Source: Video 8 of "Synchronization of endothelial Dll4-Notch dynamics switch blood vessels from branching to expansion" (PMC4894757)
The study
The authors follow expression of the Notch ligand Dll4 in endothelial cells, using reporter mouse embryonic stem cells grown as sprouting embryoid bodies in collagen gel, mouse tissue and computer simulations, and vary Vegfa or Dll4 dose.

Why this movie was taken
It shows a sprout from the 7Dll4-dVenus line, which carries multiple extra integrated copies of a Dll4-dVenus transgene, in normal Vegf (50 ng/ml). dVenus is a destabilised yellow fluorescent protein (half-life about 15 min) reporting Dll4 expression; a heatmap colour scale shows its intensity. Confocal time-lapse, single view. White spheres are 10 µm Imaris tracking spots placed in the sprout, not segmented cells; a single one at the tip is used to follow its position. The coloured line appears to be the sphere's track; its colour code is not stated. The movie may replay the sequence with different overlays. Scale bar 20 µm. The printed clock runs from 0 to about 40 min in the frames seen, but the methods state one stack every 30 min, so real elapsed time is uncertain.

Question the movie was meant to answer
How does Dll4 reporter intensity vary over time in different parts of the sprout, and how does the tip's position change?

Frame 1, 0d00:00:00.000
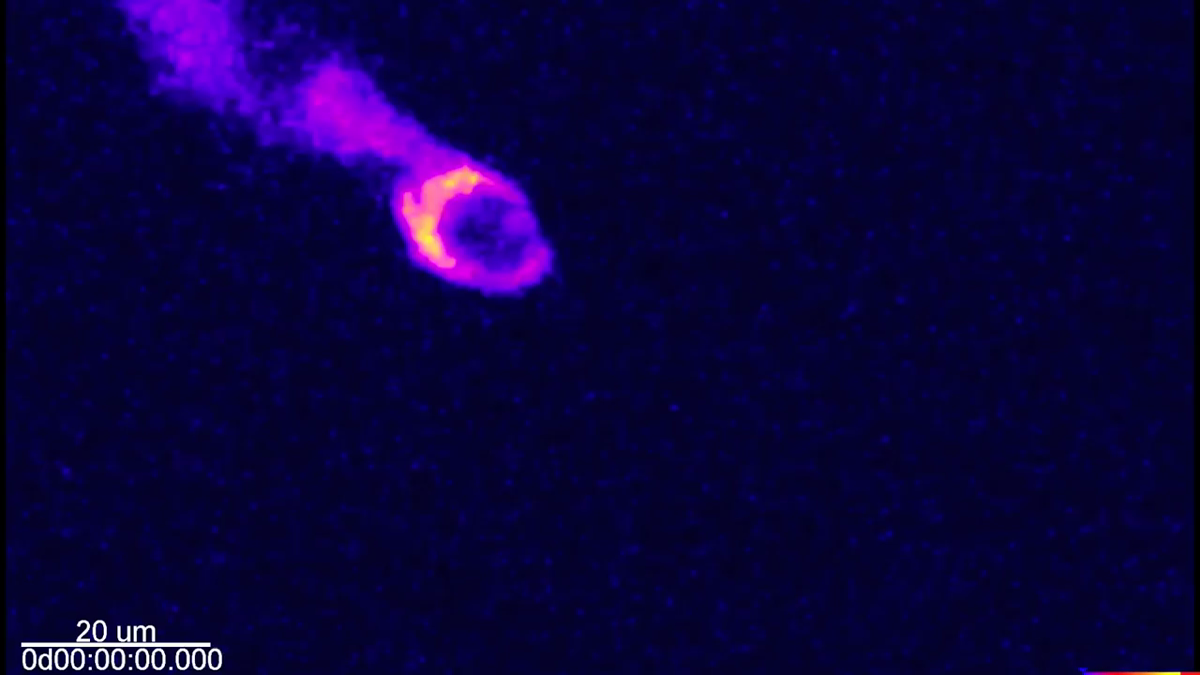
This is an endothelial sprout growing from an embryoid body into collagen, a model of how a new vessel chooses its leading cell. Vegf acting on its receptors raises Dll4 in endothelial cells. Dll4 activates Notch in neighbours, which lowers their Vegf responsiveness and normally favours alternating tip and stalk states. In this line, extra Dll4-dVenus transgene copies probably raise the ligand dose, so the movie asks how that feedback plays out over time under normal Vegf. Because dVenus lasts only about 15 minutes, its signal follows recent Dll4 expression, although maturation and decay still blur quick changes.

At the start, expression is uneven along the sprout. The rounded end, about 16 µm long, reports the strongest Dll4, concentrated in a crescent on the side facing the stalk, while the trailing stalk is weaker but clearly positive. The crescent borders a dim interior roughly 10 µm across, which could be a nucleus with little reporter, a vacuole or a lumen; without a nuclear or membrane marker I can't choose, nor count the cells. No long filopodia are visible, though fine ones could be too dim to register. One frame cannot show whether the tip is advancing, stalled or retracting.

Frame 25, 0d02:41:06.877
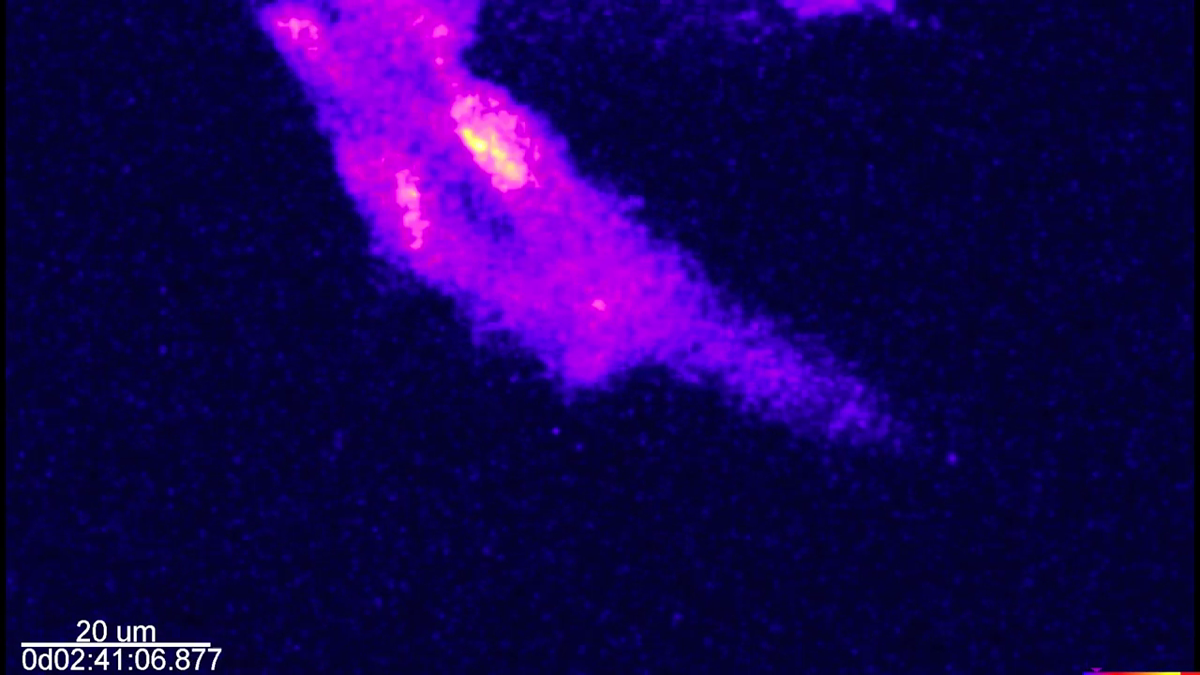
The sprout has grown forward in steps while Dll4 expression rose and fell in its leading part, so high Dll4 is not a fixed property of the tip. The rounded end first stretches into a tapered front and its reporter drops; that front then stays roughly in place while its signal peaks at 1:00, falls by 1:20 and partly recovers. In the last hour or so on the printed clock it resumes extension as a narrow, weakly reporting process, ending about 40 µm beyond its starting point. The dim interior disappeared early, which argues against a stable lumen.

Front and stalk run roughly opposite at first: the front is the stronger at 0:00 and 1:00, the stalk at 0:20 and 1:20. General signal loss or a change of display cannot produce that, though movement in depth of one part could contribute. Regulated Dll4 production with rapid dVenus turnover probably underlies these swings, and the early opposition is what delayed Notch feedback would give, but two reversals are few and Notch activity isn't measured. The opposition does not clearly continue afterwards. The weakly reporting gap between front and stalk later fills with signal as the sprout broadens, perhaps through cell movement, renewed expression or both.

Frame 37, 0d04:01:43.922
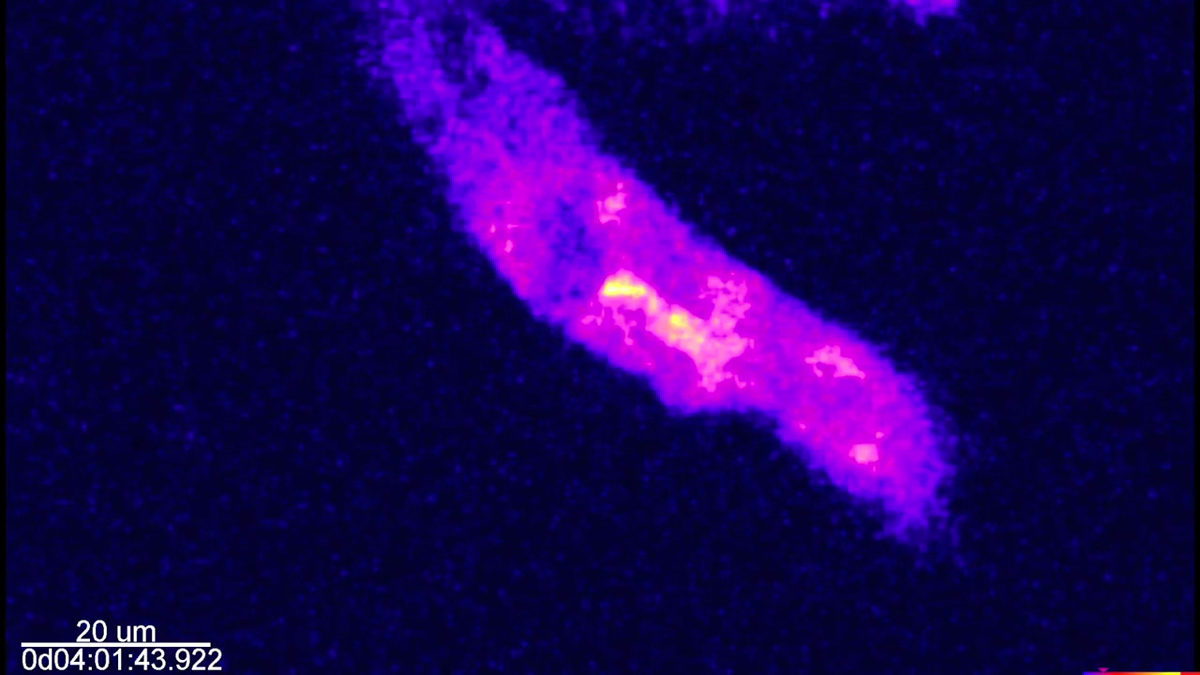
The sprout now advances mainly by bringing its body forward into the process it had extended, while Dll4 expression rises in the front. At about 3:01 and 3:41 a faint, thin process, probably a filopodium, reaches ahead of the tip. The second points the way the front then bends and advances, consistent with probing before commitment. Overall the tip gains only about 10 µm, but the narrow process becomes a broad, blunt front, probably as cytoplasm or a cell moves into it.

The front's reporter climbs by 3:21, dips at 3:41, then gains strong patches at 4:01. Behind it, the earlier bright patch fades while another appears on the opposite flank by 3:21 and shifts forward, suggesting movement of an expressing cell or region. The rear stalk dims, partly recovers, then dims again. These unsynchronised swings fit local Dll4 regulation, perhaps through Notch feedback, though cell rearrangement also contributes. Sampling every 20 minutes, longer than dVenus's half-life, could miss faster changes.

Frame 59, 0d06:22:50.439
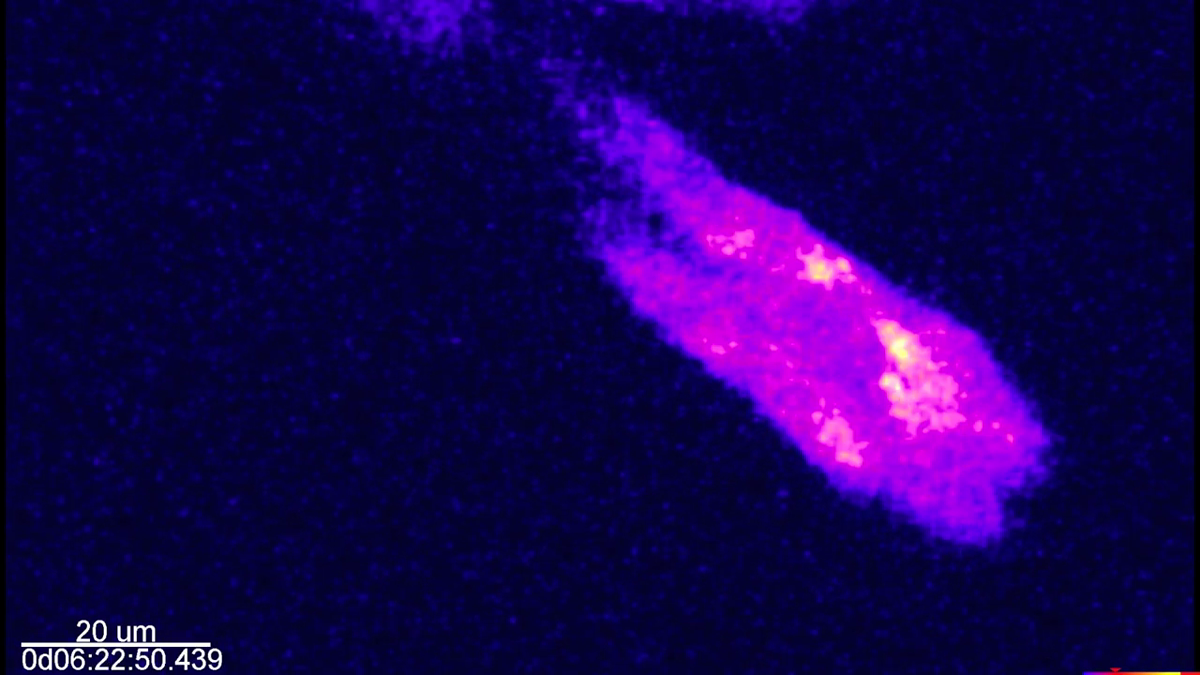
The sprout now shortens and thickens as its rear catches up with a nearly stationary front. From 4:42, a dim zone increasingly separates two Dll4-expressing masses, probably different cells, joined by a narrow waist at 5:22. By 6:02 the rear mass's trailing end has come forward about 10 µm and its brightest part about 15 µm, and it slides along the front mass's flank until the two lie side by side at 6:22, while the tip gains only about 5 µm. This resembles the cell position exchange known from other sprouts, but no overtaking of the tip is seen.

Dll4 expression in the front dips at 4:21, rises strongly by 5:22, then drops at 6:02 before a strong patch reappears. The rear mass is also bright at 5:22, so the two are high together, not simply opposite. That hints at partly shared timing, perhaps from strong Dll4-Notch coupling, but one overlap cannot establish it. The stalk behind fades to a faint link, through low expression, thinning or movement in depth; detachment isn't proven.

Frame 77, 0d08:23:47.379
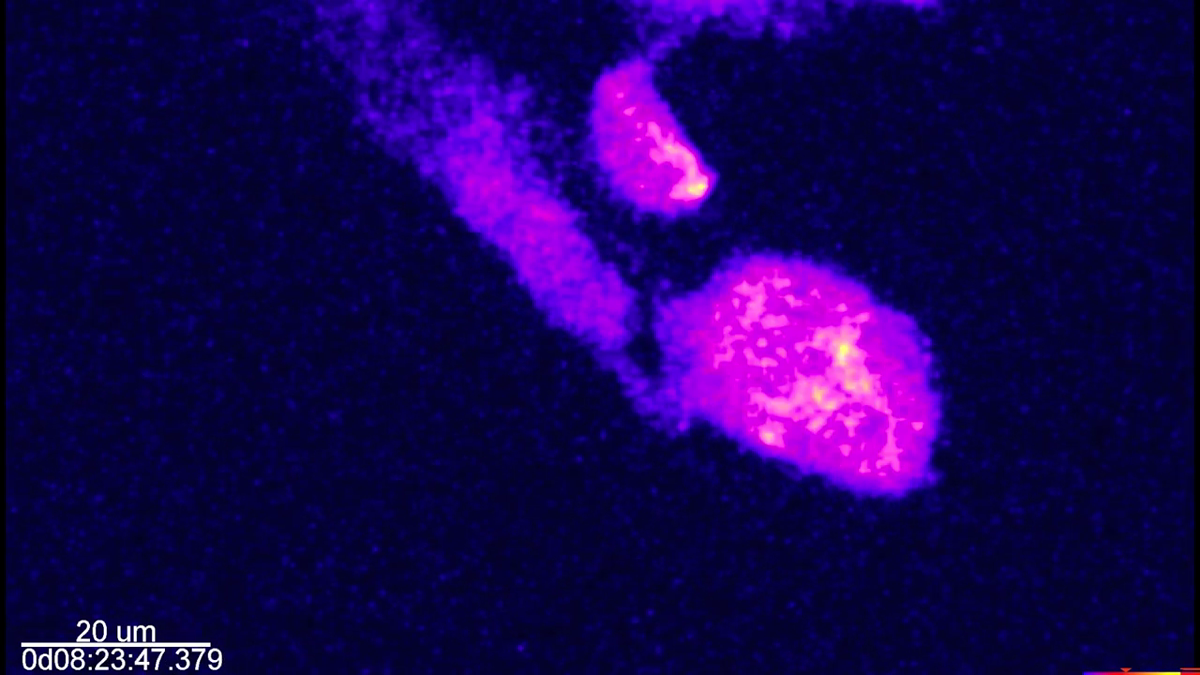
The sprout now comes apart from behind, and its front retracts after a last small advance. Its rear splits into two limbs by 6:42, so the side-by-side arrangement I likened to position exchange was not a completed swap. One limb breaks from the stalk at 7:03. From 7:23 what remains of it slides backward out of the front, carrying a very strong Dll4 site at its forward end; it parts from the front by 8:03 and shortens, joined by a thin strand to neighbouring tissue. Because the site travels with the limb, that limb is probably a separate Dll4-expressing cell leaving the front. The other limb keeps a narrow tether to the front, which rounds up and pulls back roughly 10-15 µm. Weakened adhesion and actomyosin contraction could do this; rounding before division or cell stress are alternatives. Thin links below detection may remain.

Dll4 expression in the front falls by 7:43, then is high at 8:03, when the departing limb is dimmer apart from its site. That single reversal resembles Notch-mediated alternation, unlike the shared peak at 5:22, but by 8:23 both are fairly high. Strong Dll4 here accompanies retraction, so it does not ensure forward growth.

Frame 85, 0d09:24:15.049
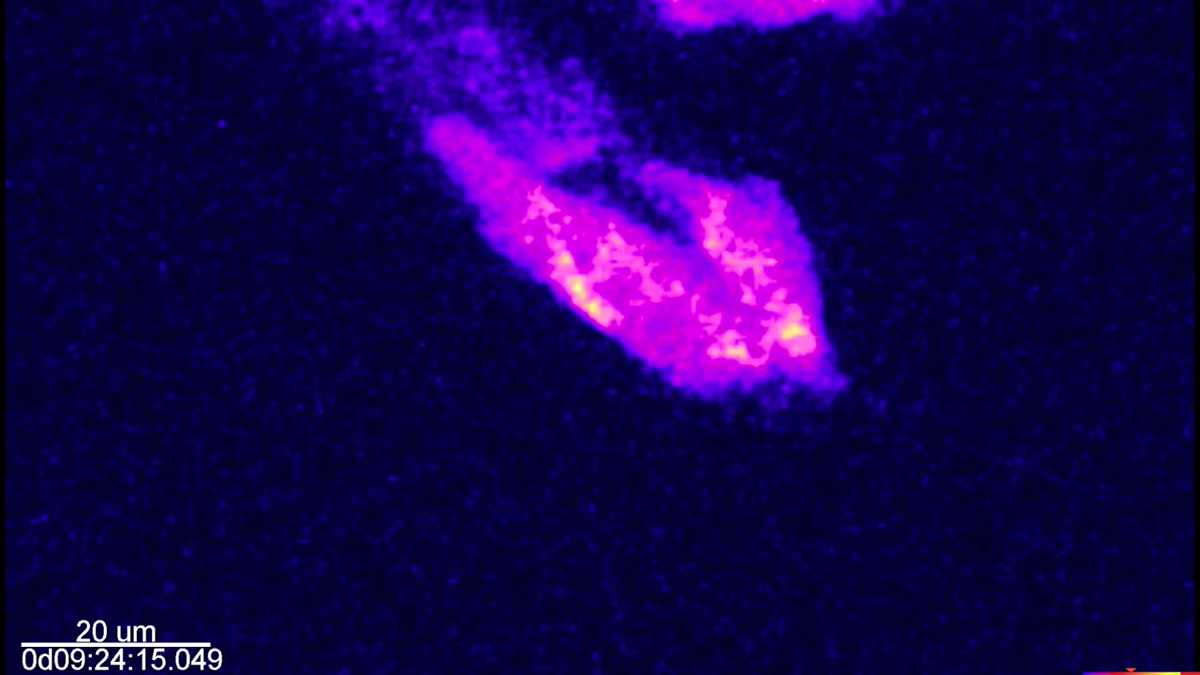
The front keeps retracting but doesn't break away. Its narrow tether becomes a broad junction with the dim stalk by 8:43, weakening the idea of the sprout coming apart. The front first elongates with little tip advance; by 9:24 the tip lies roughly 14 µm further back. The detached limb shrinks to a dim strand and then disappears, probably drawn into the neighbouring tissue, though fading or movement in depth could look the same.

Dll4 expression in the front peaks in a hot spot near the tip at 8:43 while the stalk limb falls, again as opposites. By 9:24 the hot spot has faded, and two Dll4-expressing lobes lie side by side, separated by a rear-facing cleft. The longer lobe occupies much of the former stalk limb's position, so that limb's cell may have re-expressed Dll4, or front cytoplasm may have moved back. Similar levels in both lobes again show that opposition is temporary.

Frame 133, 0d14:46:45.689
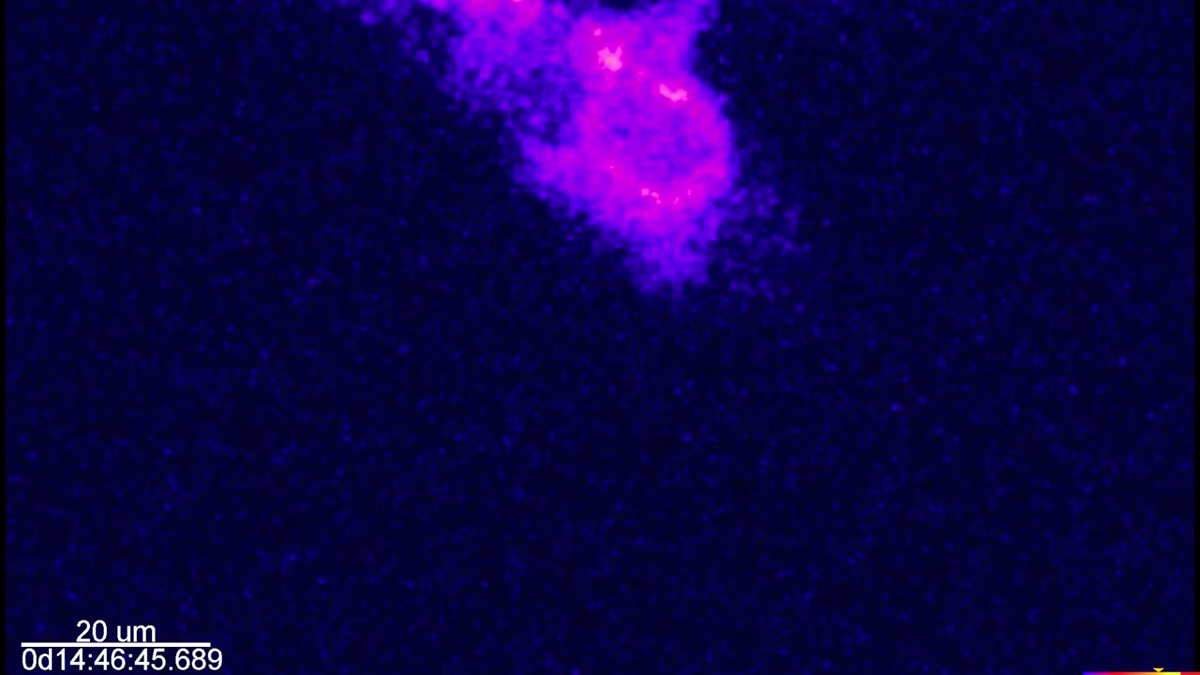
The sprout pauses its retraction, remodels its body while the tip roughly holds position, and then withdraws. The two lobes merge by 10:04, with strong Dll4 expression behind a fainter leading edge. By 11:05 the front has become a slender, hooked process only about 5-8 µm longer, and its reporter has fallen sharply; thinning may contribute. Extension with weak Dll4 recalls the early advance, so high expression isn't needed for reaching forward.

The front broadens while still dim at 12:05, then becomes two parallel, moderately expressing strands by 12:45. These could be two cells or a split process. By 13:46 a brighter, pointed mass lies behind the front limb, across a gap.

The limb then folds back on that mass rather than fading. By 14:06 its tip has drawn back about 10 µm and its end curls round to the mass, enclosing the gap; by 14:26 the loop is closing with the limb still clearly Dll4-positive, and by 14:46 a single blunt, moderately expressing body leads, its tip roughly 15 µm further back than at 13:46. Limb and mass have most simply merged, perhaps as one cell rounds up against another; a faint haze ahead may be a thin remnant or tissue at another depth. Dll4 recovers only partly, possibly reflecting sustained Notch feedback or weaker Vegf drive, neither measured here.

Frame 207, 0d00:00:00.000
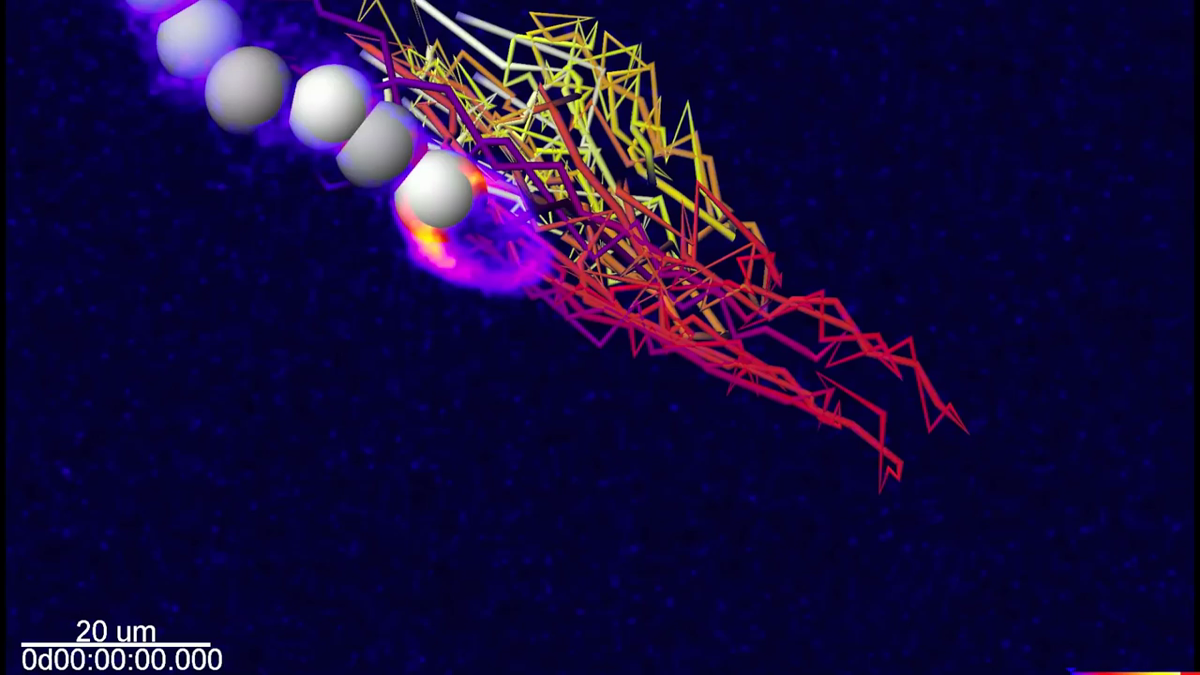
The sprout switches from withdrawal back to extension, first by sending out a new process that then appears cut off from it. By 15:27 the body's tip has drawn out into a narrow, weakly Dll4-expressing process about 10 µm long, and at 15:47 the end of this process has thickened next to the body. By 16:07 the body has drawn back and dimmed, leaving that end as a weak mass across a gap, some 20 µm beyond the edge at 15:06. A thin link below detection could still join them. The mass brightens and dims twice by 17:07, then draws back about 14 µm by 18:08 as the body re-extends. The two become continuous, and the mass's side survives as a dim limb at 18:48.

The opposite column, strongly Dll4-positive, holds its place while the dim limb withdraws, so it leads by 19:28. A broad, tapered front follows by 20:09, with raised expression across much of the sprout suggesting shared recovery. By 21:29 the edge has gained about 12-14 µm from 20:09 as a moderately expressing column on the other flank, leaving a weaker one behind.

The sequence then restarts at 0:00, not a biological reset. Jagged, overlapping tracks support repeated advance and retreat along the sprout, though spot placement probably adds jitter and spots aren't cells.

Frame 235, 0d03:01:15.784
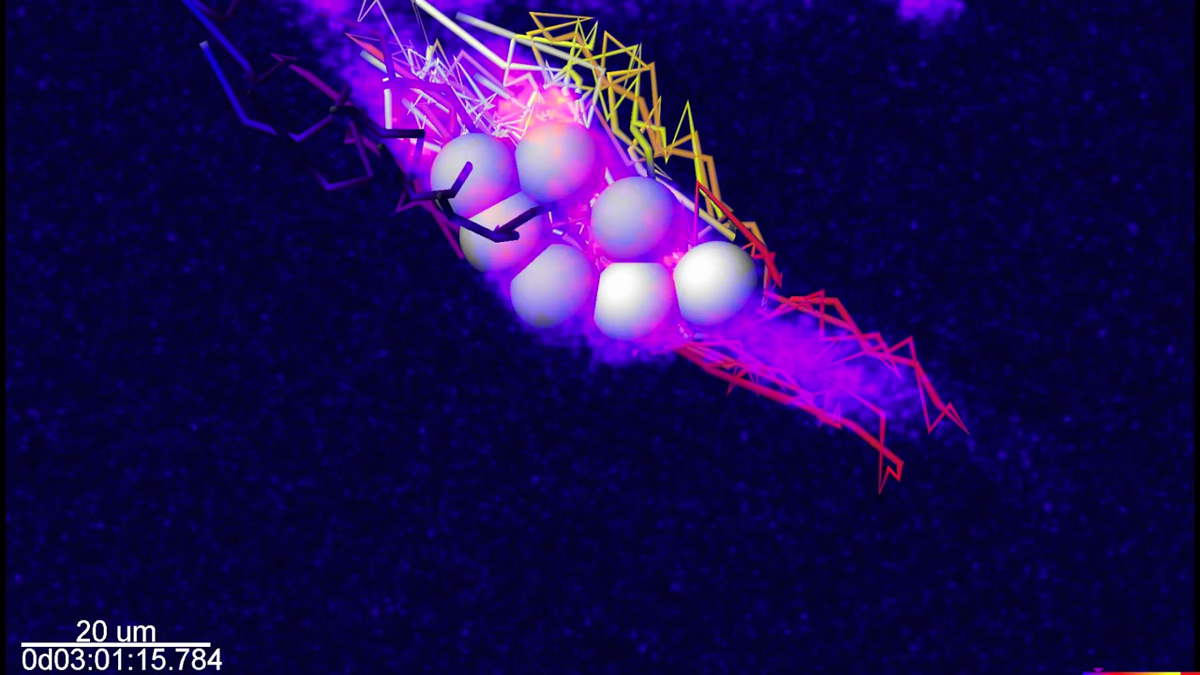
This replay isn't a second growth episode. It shows the same early advance, with spots now following the body as it moves into space the front had already explored. The body changes from a narrow chain to a broader mass, and the foremost spot moves forward roughly 30 µm, though spots aren't cells and their identities may change.

The front's Dll4 pulse is brief: moderate at 0:40, strong at 1:00 and weak by 1:20. At dVenus's half-life, a 20-minute drop this sharp suggests production fell steeply, although depth changes could add to it. The visible stalk is bright at 0:40, weaker at 1:00 and patchily brighter by 1:20, briefly opposite to the front, as Notch feedback could produce. The spots hide too much to establish this.

At 2:20 the stalk also shows a short side protrusion with a faint thread, gone by 3:01, probably sideways probing that was abandoned. The weakly expressing tip process still leads the stronger body.

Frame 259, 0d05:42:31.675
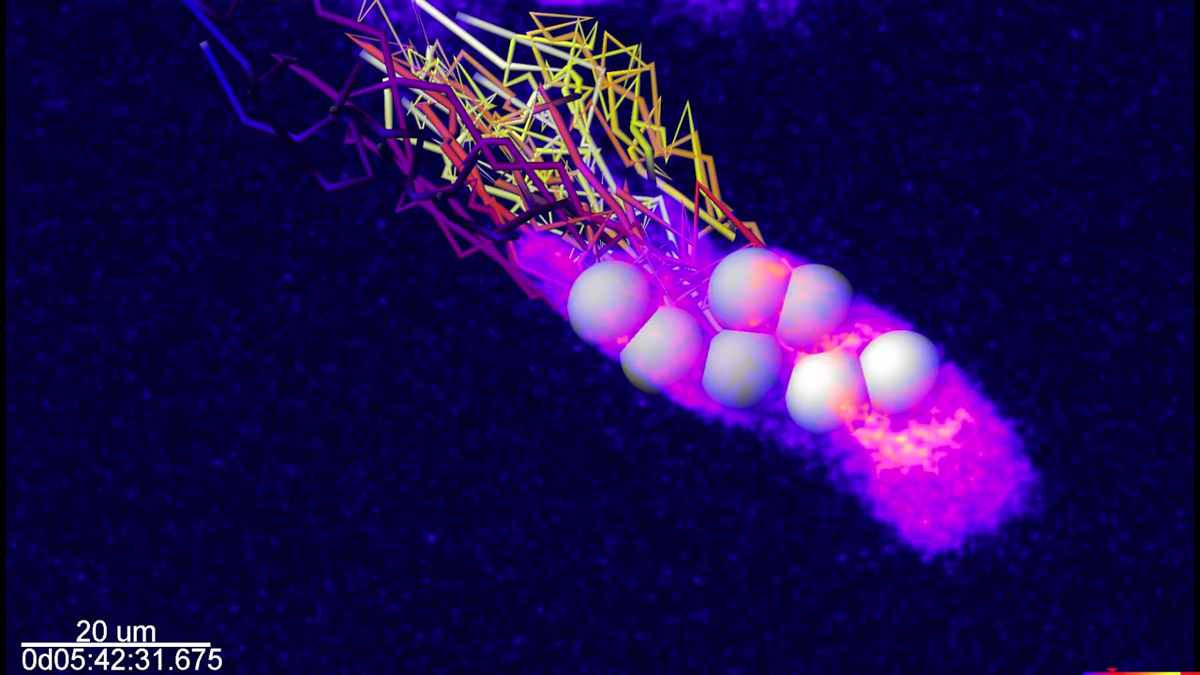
The sprout pushes its tip out early and then brings its body up behind it. The tip gains about 8-10 µm by 4:01, barely moves until 5:22, then steps forward about 5 µm at 5:42. The spots keep moving, and the foremost and rearmost each end about 20 µm further on. This supports the earlier reading of a rear catching up with a slowed front, perhaps by contraction or cell migration. The same two spots seem to stay foremost, giving no sign of overtaking.

Dll4 expression in the front rises by 4:01, falls at 4:21, then rebuilds from 4:42 to 5:22 while the tip barely moves, and is still high as it steps forward. A compact, very strong site in the body persists through the front's dip, so the fall is local rather than sprout-wide. Both are then high at 4:42, again not strict alternation. By 5:42 the strongest expression forms a band behind a weaker leading rim; this could be the thicker cell body or a boundary between cells, and without a membrane marker I can't tell which.

